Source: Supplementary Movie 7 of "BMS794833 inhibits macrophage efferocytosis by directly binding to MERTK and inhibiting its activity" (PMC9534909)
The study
The authors study a small-molecule inhibitor of the receptor kinase MERTK and set up live imaging assays of how macrophages derived from human monocyte cell lines take up dead cells (efferocytosis) or bacterial particles (phagocytosis).

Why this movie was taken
It belongs to the set-up of the phagocytosis assay. THP-1 human monocytes were treated with 100 nM PMA for 2 days to differentiate them into macrophages, then given pHrodo Red S. aureus BioParticles (20 µg per well of a 96-well plate). No inhibitor treatment is mentioned for this movie. Single panel: bright field (grey) merged with pHrodo fluorescence, which appears orange in this file. The dye is colourless at neutral pH and fluoresces in acidic surroundings (about pH 5–6). Images were taken every 1 h for 24 h on an Operetta CLS; the file has 26 frames, so the exact time of each frame is slightly unsure. No clock or scale bar is printed.

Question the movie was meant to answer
Do THP-1-derived macrophages take up the particles, and how does the pHrodo signal behave over time and where is it?

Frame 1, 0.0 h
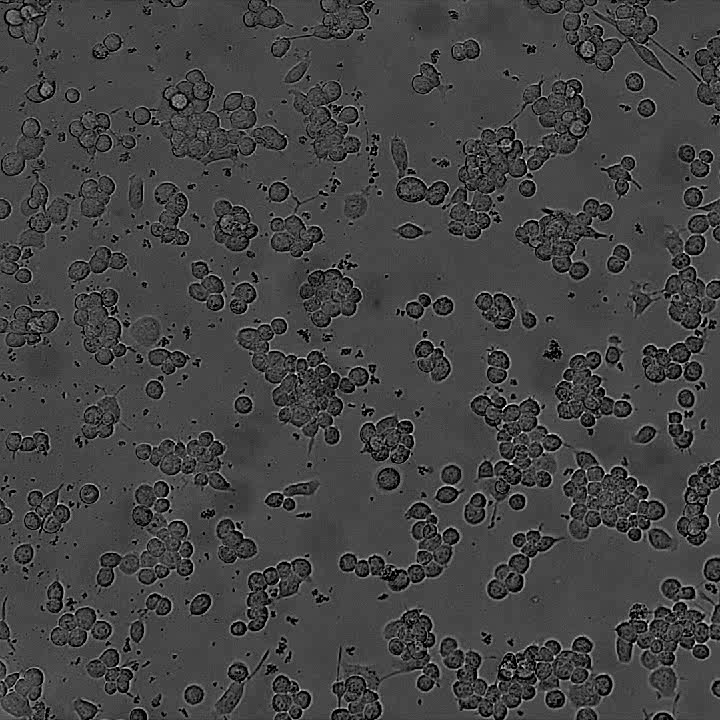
These are THP-1 monocytes that PMA, by activating protein kinase C, has pushed toward a macrophage state: such cells typically leave the cell cycle, adhere and become better phagocytes. Here the response looks uneven, since many cells remain round and gathered in clusters or chains, while a minority have flattened, become spindle-shaped or sent out thin processes.

Their prey is killed S. aureus carrying pHrodo, the small dark grains and clumps scattered between the cells. Macrophages generally bind such particles through scavenger and other pattern-recognition receptors, or through Fc and complement receptors if serum has opsonised them, then close an actin-driven cup around them. The resulting phagosome fuses with endosomes and lysosomes while the V-ATPase pumps in protons. The dye therefore reports arrival in an acidic compartment, rather than binding or engulfment alone, and the experiment asks when and where that happens.

At this point the system is before detectable acidification: no pHrodo signal is visible, even over the particle clumps, as expected in near-neutral medium. Most particles lie free, but some clumps already touch cells, including one within a chain of round cells. Bright field cannot show whether those are attached, merely overlying or newly engulfed but not yet acidified.

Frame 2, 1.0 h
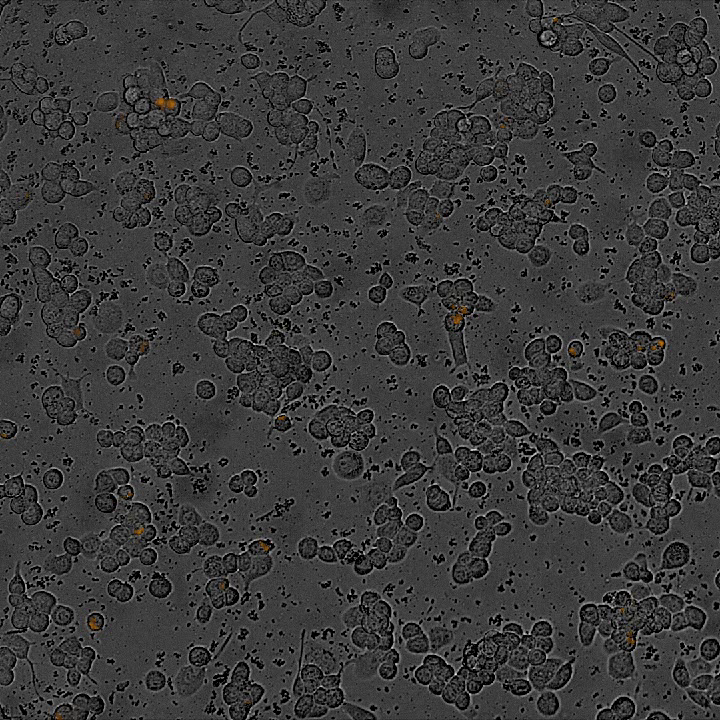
Within the first hour some of these macrophages have taken particles all the way into acidic phagosomes. pHrodo now lights up as small, discrete spots, and these lie on cells, whereas the free particles between them stay dark. That contrast argues against acidified medium and for proton pumping into sealed compartments, probably by V-ATPase as phagosomes fuse with late endosomes and lysosomes. An hour is ample: in other macrophages, phagosomes acidify within tens of minutes of closure.

The response is patchy. A minority of cells carry one or a few spots, while neighbours in the same cluster have none. Isolated round cells are among the positives, so flattening is not required for uptake. Chance encounter with prey probably contributes as well as uneven differentiation, since many more particles have now settled among the cells. Contact alone is not enough: the clump in the chain of round cells is still dark, so it is probably bound or overlying, or enclosed but not yet acidified.

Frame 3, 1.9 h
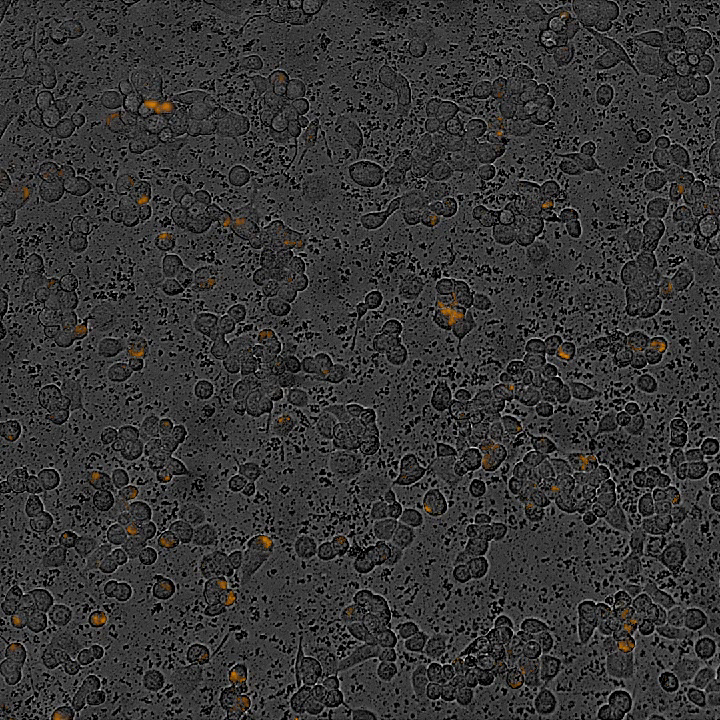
Uptake is spreading through the population: over this hour many more macrophages have delivered particles to acidic compartments, and several already positive cells now carry a larger load. A cell group that was dark at 1 h has joined its neighbours and shows several pHrodo spots, while the brightest cluster near the centre has gone from a few spots to a branching patch. New engulfment, further acidification of earlier phagosomes, or both could produce this gain. More particles have also settled, so cells meet prey more often.

Within many round cells the signal fills a patch on one side rather than the whole cell. This fits particles held in phagosomes, perhaps gathered beside the nucleus by dynein-driven transport, although clustering near the entry site would look similar. Some cells have changed shape, one trailing a long process, so they remain motile. The dense clump among the chained cells is still largely dark, as are free particles, so contact still does not guarantee acidification.

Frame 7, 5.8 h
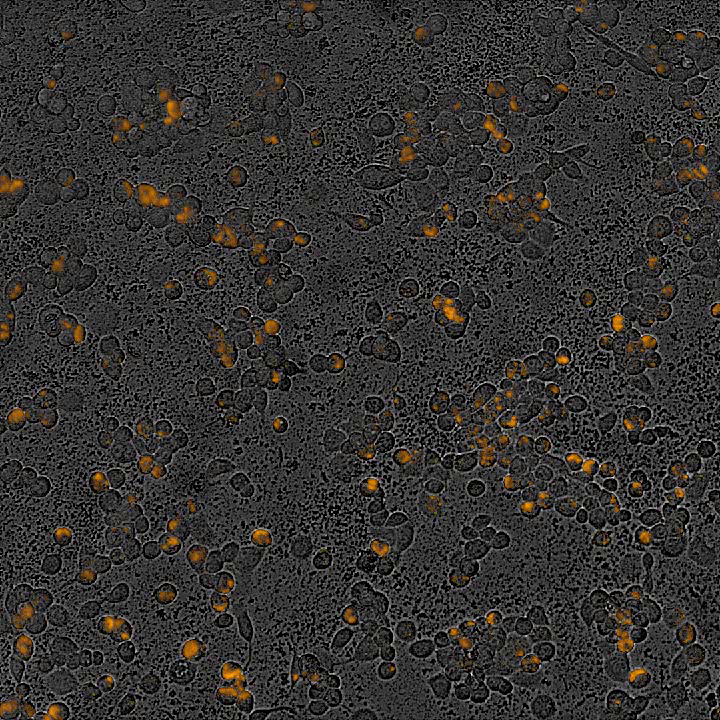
The macrophages are now accumulating acidified cargo as a population. pHrodo-positive cells become steadily more common from 1.9 h, with roughly three times as many labelled patches and about five times the total signal by 5.8 h. Many that began with one or two spots now hold a large bright patch. Each hour adds about as much signal as the one before, so uptake and acidification are not yet slowing. Labelled cells that can be followed stay bright for hours, so their phagosomes apparently remain acidic while repeated uptake, and probably phagosome fusion, enlarges the patch. Most patches still occupy one side of the cell, as expected for phagolysosomes gathered beside the nucleus.

Settled particles now carpet the well yet stay dark, so acidification remains confined to cells. Prey supply probably matters: one chain of round cells beside a sparser area stays almost unlabelled until weak signal appears at its end. Dark cells elsewhere amid plentiful particles suggest that phagocytic capacity also varies. Beside the formerly dark clump, a cell brightens progressively from 2.9 h, so some of that material has probably been engulfed, although grains remain.

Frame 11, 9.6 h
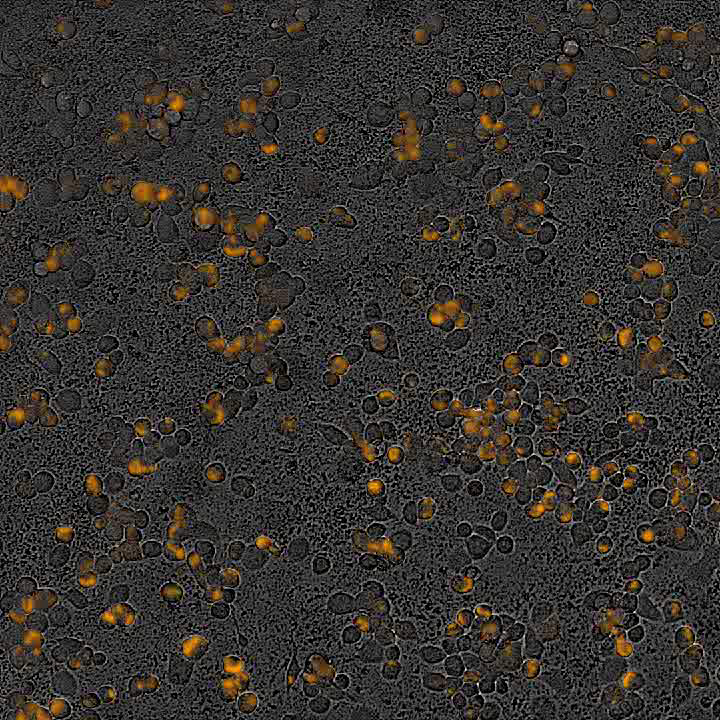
The macrophages have moved from recruiting new eaters toward consolidating what they hold. Some cells still turn positive, including a flattened one that was nearly dark at 5.8 h and now carries a distinct pHrodo patch, but most of the gain comes from cells already labelled. In the crowded cluster, scattered spots give way to broader patches, consistent with continued uptake plus phagosome clustering or fusion; slight blur may exaggerate this. Many patches form crescents beside a dark zone, probably the nucleus, supporting retention in cytoplasmic phagolysosomes rather than dye leakage.

Carrying cargo does not stop movement: one labelled cell elongates, then rounds up again, still bright. The cell at the end of the sparse-area chain fills from a weak signal to a strong crescent and separates from it. Its former neighbours rearrange, so they are probably alive, yet remain dark with few particles nearby. That fits limited prey, although low phagocytic competence is not excluded. Free particles stay dark.

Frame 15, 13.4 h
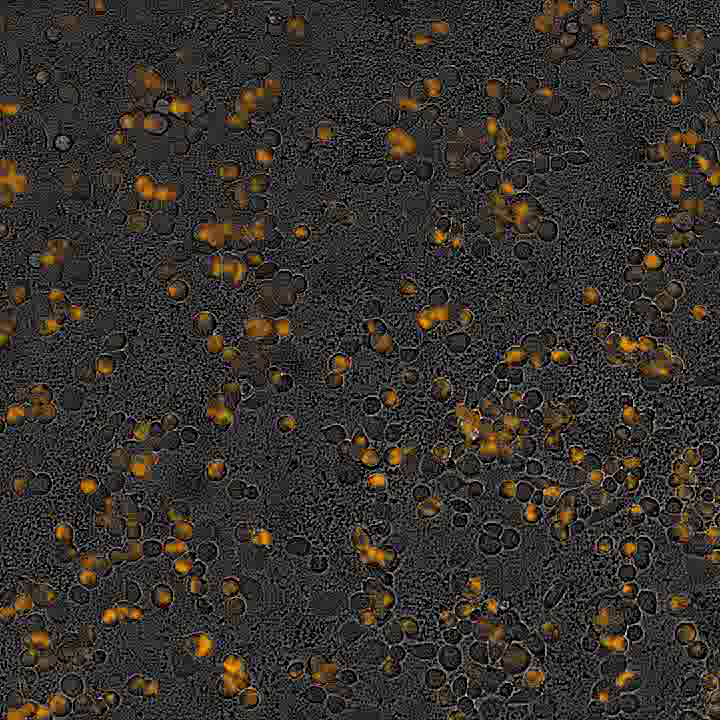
The macrophages are still adding acidified cargo, though more slowly than before, and mainly in cells that are already labelled. Total pHrodo signal is about 30% higher than at 9.6 h, while the number of separate labelled patches hardly changes. Repeated uptake into the same cells, or further acidification of what they already hold, would both produce that. Most cells that can be followed stay labelled while others remain dark. Persistent signal means the phagosomes stay acidic, presumably through continued V-ATPase activity. It also suggests that the dye outlasts any digestion of the particles, which this probe cannot report.

Shape changes alter how the cargo looks: one spread, star-shaped cell with faint, diffuse signal rounds up and now shows a compact, brighter patch. Gathering of existing phagosomes would explain this as well as fresh uptake.

The unlabelled cells beside the sparse area extend a long process, then retract into a tight group, still dark. They are motile, so loss of viability is an unlikely reason for their lack of uptake. Free particles remain dark; coarser image compression makes small differences between single cells unreliable.

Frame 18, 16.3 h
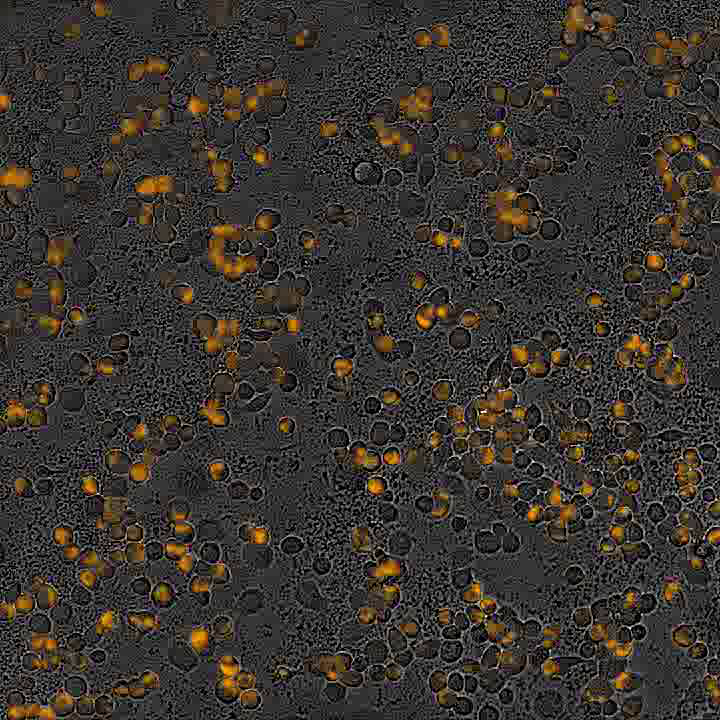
The macrophages gain acidified cargo only slowly in this interval, and the more visible activity is movement with the cargo they hold. Total pHrodo signal rises by about 12%, the slowest rate since the first hour, so uptake or acidification has slowed but not stopped. Most labelled cells stay labelled, and many local changes come from where they sit. One bright aggregate bends into an open ring, and the crowded cluster around the old dense clump loosens, so its signal separates into patches belonging to individual cells. One labelled cell narrows and then rounds up with its crescent intact, again supporting stable retention in phagolysosomes.

The tight dark group beside the sparse area shifts from a cloverleaf to a row but still acquires no clear signal. The ground next to it looks barer than at 13.4 h, but this is no evidence of grazing: similar smooth ground develops in the companion movie of particles without cells, as compression erases fine grains. Where free particles remain visible, they stay dark, so acidification is still confined to cells.

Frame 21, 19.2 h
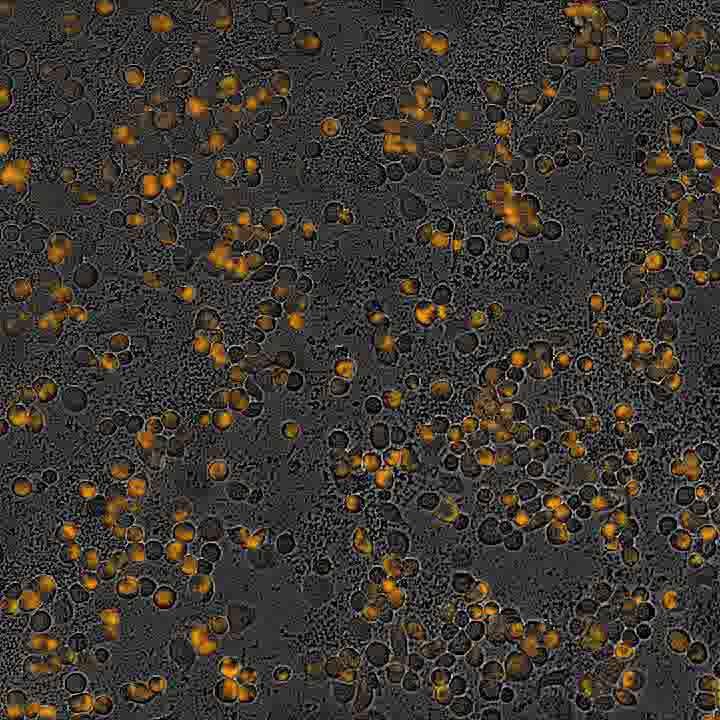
The macrophages are again gaining label noticeably: total pHrodo signal rises by about 17% over these three hours and labelled patches become more numerous, from roughly 200 to 235. The rise is spread over nearly the whole field, so uptake or acidification is still under way at 19 h alongside long retention. With hourly sampling, some apparently new positives may be migrants or cells separating from a cluster, but movement within the field cannot by itself raise the total.

Single cells also brighten and dim without new cargo. An isolated labelled cell's compact patch fades as it spreads by 17.3 h, remains diffuse in an irregular, star-like shape at 18.2 h, and is compact again once it rounds up at 19.2 h. Such a reversible change strengthens the earlier idea that shape and phagosome position can change local brightness without fresh uptake or loss of acidity, although passing through focus could contribute.

The open ring loosens into an arc of individually labelled cells. A dark round cell stays close to a brightly labelled one throughout without gaining signal, and the group beside the sparse area also remains dark. Proximity to loaded neighbours therefore does not visibly transfer label; limited prey or low competence still fits.

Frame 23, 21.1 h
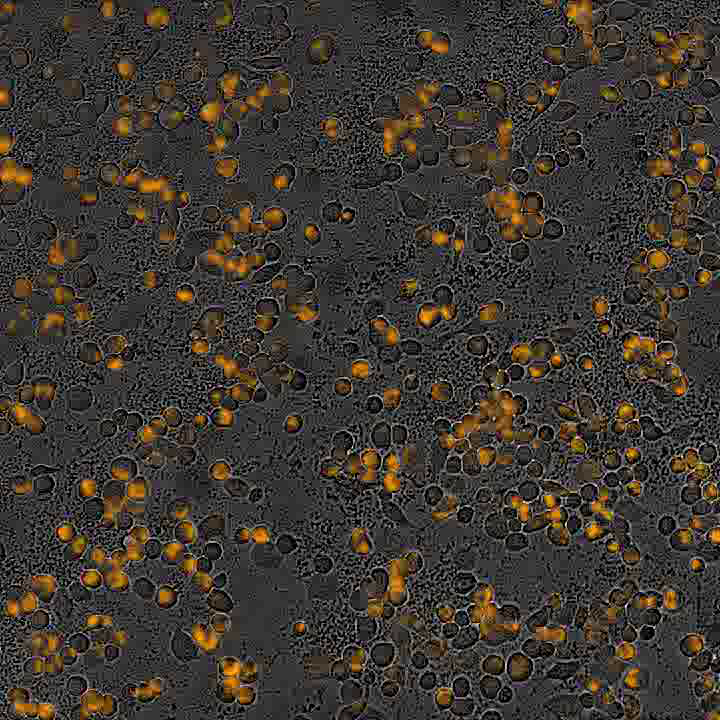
The macrophages keep gaining acidified cargo while they move with it: total pHrodo signal rises by a further 9% or so by 21 h, in most parts of the field, while the number of labelled patches is unchanged. Cells that already hold label therefore probably account for most of the gain. Redistribution is superimposed on this. A joined group of labelled cells resolves into two rounded cells, each with its own patch, and another labelled group rearranges into a row.

Individual cells still vary. One round cell loses its bright crescent as it broadens by 20.2 h and stays dim and diffuse at 21.1 h. Spreading of its phagosomes or a focus shift probably explains this, but without recovery, partial loss of acidity or dye cannot be excluded. Conversely, the faint partner in a separating pair becomes more distinctly labelled, which could be late uptake or simply existing phagosomes becoming easier to see.

The dark round cell beside loaded neighbours stays dark, as do visible free particles, so label remains confined to particular cells rather than spreading between them.

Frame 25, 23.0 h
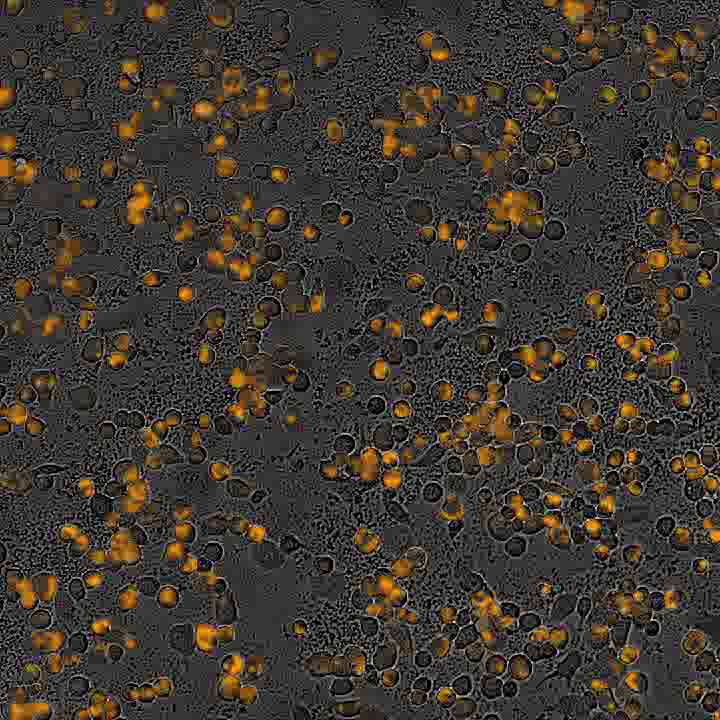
The macrophages are still adding acidified cargo late in the movie: total pHrodo signal rises by about another 9%, and labelled patches go from roughly 235 to 255. Compared with 13.4 h the total is now up by about half, with a gain in every part of the field, so these cells have slowed but have not stopped or saturated. Cells also regroup. A curved row of labelled cells contracts into a compact aggregate by 22.1 h and stays together at 23.0 h, concentrating label they already held. One labelled cell now shows signal around a dark centre, as expected if phagolysosomes surround the nucleus, although focus could contribute.

The isolated cell whose patch dispersed and regathered between 17.3 and 19.2 h dims again as it flattens by 22.1 h, leaving only a small weak spot at 23.0 h. Having done this reversibly before, it is probably spreading its phagosomes again, though loss of acidity or dye, or departure of the cell, remains possible.

In the long-dark group beside the sparse area, the largest cell shows a first faint signal, so late uptake may be starting there; compression makes this tentative. Some other cells stay dark, one changing from round to angular, so they remain motile without detectably acquiring cargo. Visible free particles also remain dark.

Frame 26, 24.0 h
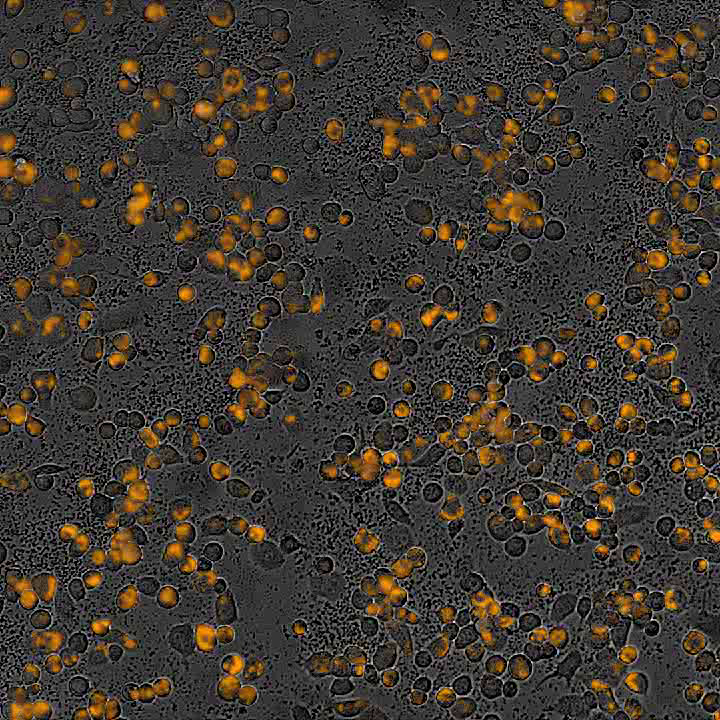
This last frame is almost certainly a repeat of the previous image: every cell keeps its position and outline, whereas cells visibly shift between all other hourly frames. It therefore adds no biological interval, and the stillness should not be read as arrest or as a plateau.

Lighter compression does place pHrodo more firmly: inside individual cell outlines, as crescents, one-sided patches or partial rings around dark centres, fitting phagolysosomes around the nucleus. It also shows that the largest cell of the long-dark group beside the sparse area now holds a weak one-sided patch, while the round cell below it is still unlabelled. That group was therefore slow rather than wholly unable to take up prey. Fine grains are visible on ground that looked bare at 23 h, so apparent clearing there was partly lost image detail.

Overall, many of these THP-1-derived macrophages take up particles, acidify them from the first hour, keep accumulating label throughout the movie and retain it for hours. A dark minority persists, and visible free particles stay dark.

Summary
PMA-treated THP-1 cells bind killed S. aureus particles, probably through pattern-recognition or opsonin receptors, enclose them by actin-driven engulfment, and acidify the phagosomes, probably by V-ATPase. pHrodo reports only that last step. At 0 h no signal is visible, although some particles already touch cells. By 1 h a minority of cells carry bright spots, and by 1.9 h many more do. By 5.8 h positive cells are common, and many hold a one-sided patch, consistent with gathered phagolysosomes. Signal climbs steadily to about 9 h, by then with most gain in cells already labelled. It slows, most clearly between 13.4 and 16.3 h, but never levels off: total signal rises by roughly half again between 13.4 and 23.0 h, everywhere in the field. Movement, regrouping and shape change are superimposed on this rise. Many cells keep acidic cargo for hours, and a dark minority persists to the end. The last frame appears to repeat the one before.

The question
The movie answers most of this clearly. Many of these macrophages take up and acidify particles. The frames at 0, 1.0, 1.9 and 5.8 h show the onset and rapid rise, 13.4 and 16.3 h the slowing, and 19.2 and 23.0 h continued gain with retention. Signal lies in cells as spots, crescents and partial rings, best seen at 24.0 h, while visible free particles stay dark. The companion movie of particles without cells shows no signal for the whole run, so the label needs cells and is not slow dye activation in medium. The answer is partial for mechanism: without a membrane or lysosome marker, an uptake blocker or an acidification blocker, the phagolysosome location is inferred. In related PMA-differentiated U-937 cells fed pHrodo beads, cytochalasin D abolished the acidified-bead fraction and bafilomycin strongly reduced it (PMC6002608), which supports this reading. The movie cannot separate binding, engulfment and acidification rates, and does not address MERTK.

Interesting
The signal keeps rising to the end, whereas mouse bone-marrow macrophages given S. aureus particles reached a plateau by about 5 h (PMC5012892). The companion U-937 movie also keeps rising. Slow phagocytes with prey in excess could explain this, as could continuing acidification or arrival of more cells. The rise is clear, the cause uncertain. Washing away free particles at 6 or 12 h, or adding cytochalasin D then, would separate late uptake from late acidification.

Some cells stay dark for hours, even beside loaded neighbours or plentiful particles. This could reflect uneven PMA differentiation or local prey shortage. In the group beside the sparse area one cell gains a weak patch only at the very end, so at least some dark cells are slow rather than incapable. Sorting dark and bright cells, comparing CD11b and scavenger receptors, then re-feeding both would test it.

One isolated labelled cell dimmed as it spread (17.3–18.2 h), became compact and bright again on rounding at 19.2 h, and dimmed once more as it flattened by 22.1 h. Phagosome dispersal and regathering probably explains this, with moderate confidence, since focus could contribute. Confocal stacks with a pH-insensitive second dye would separate position from acidity.

The bare-looking ground late in the movie should not be read as grazing, because smooth ground also develops in the movie without cells.

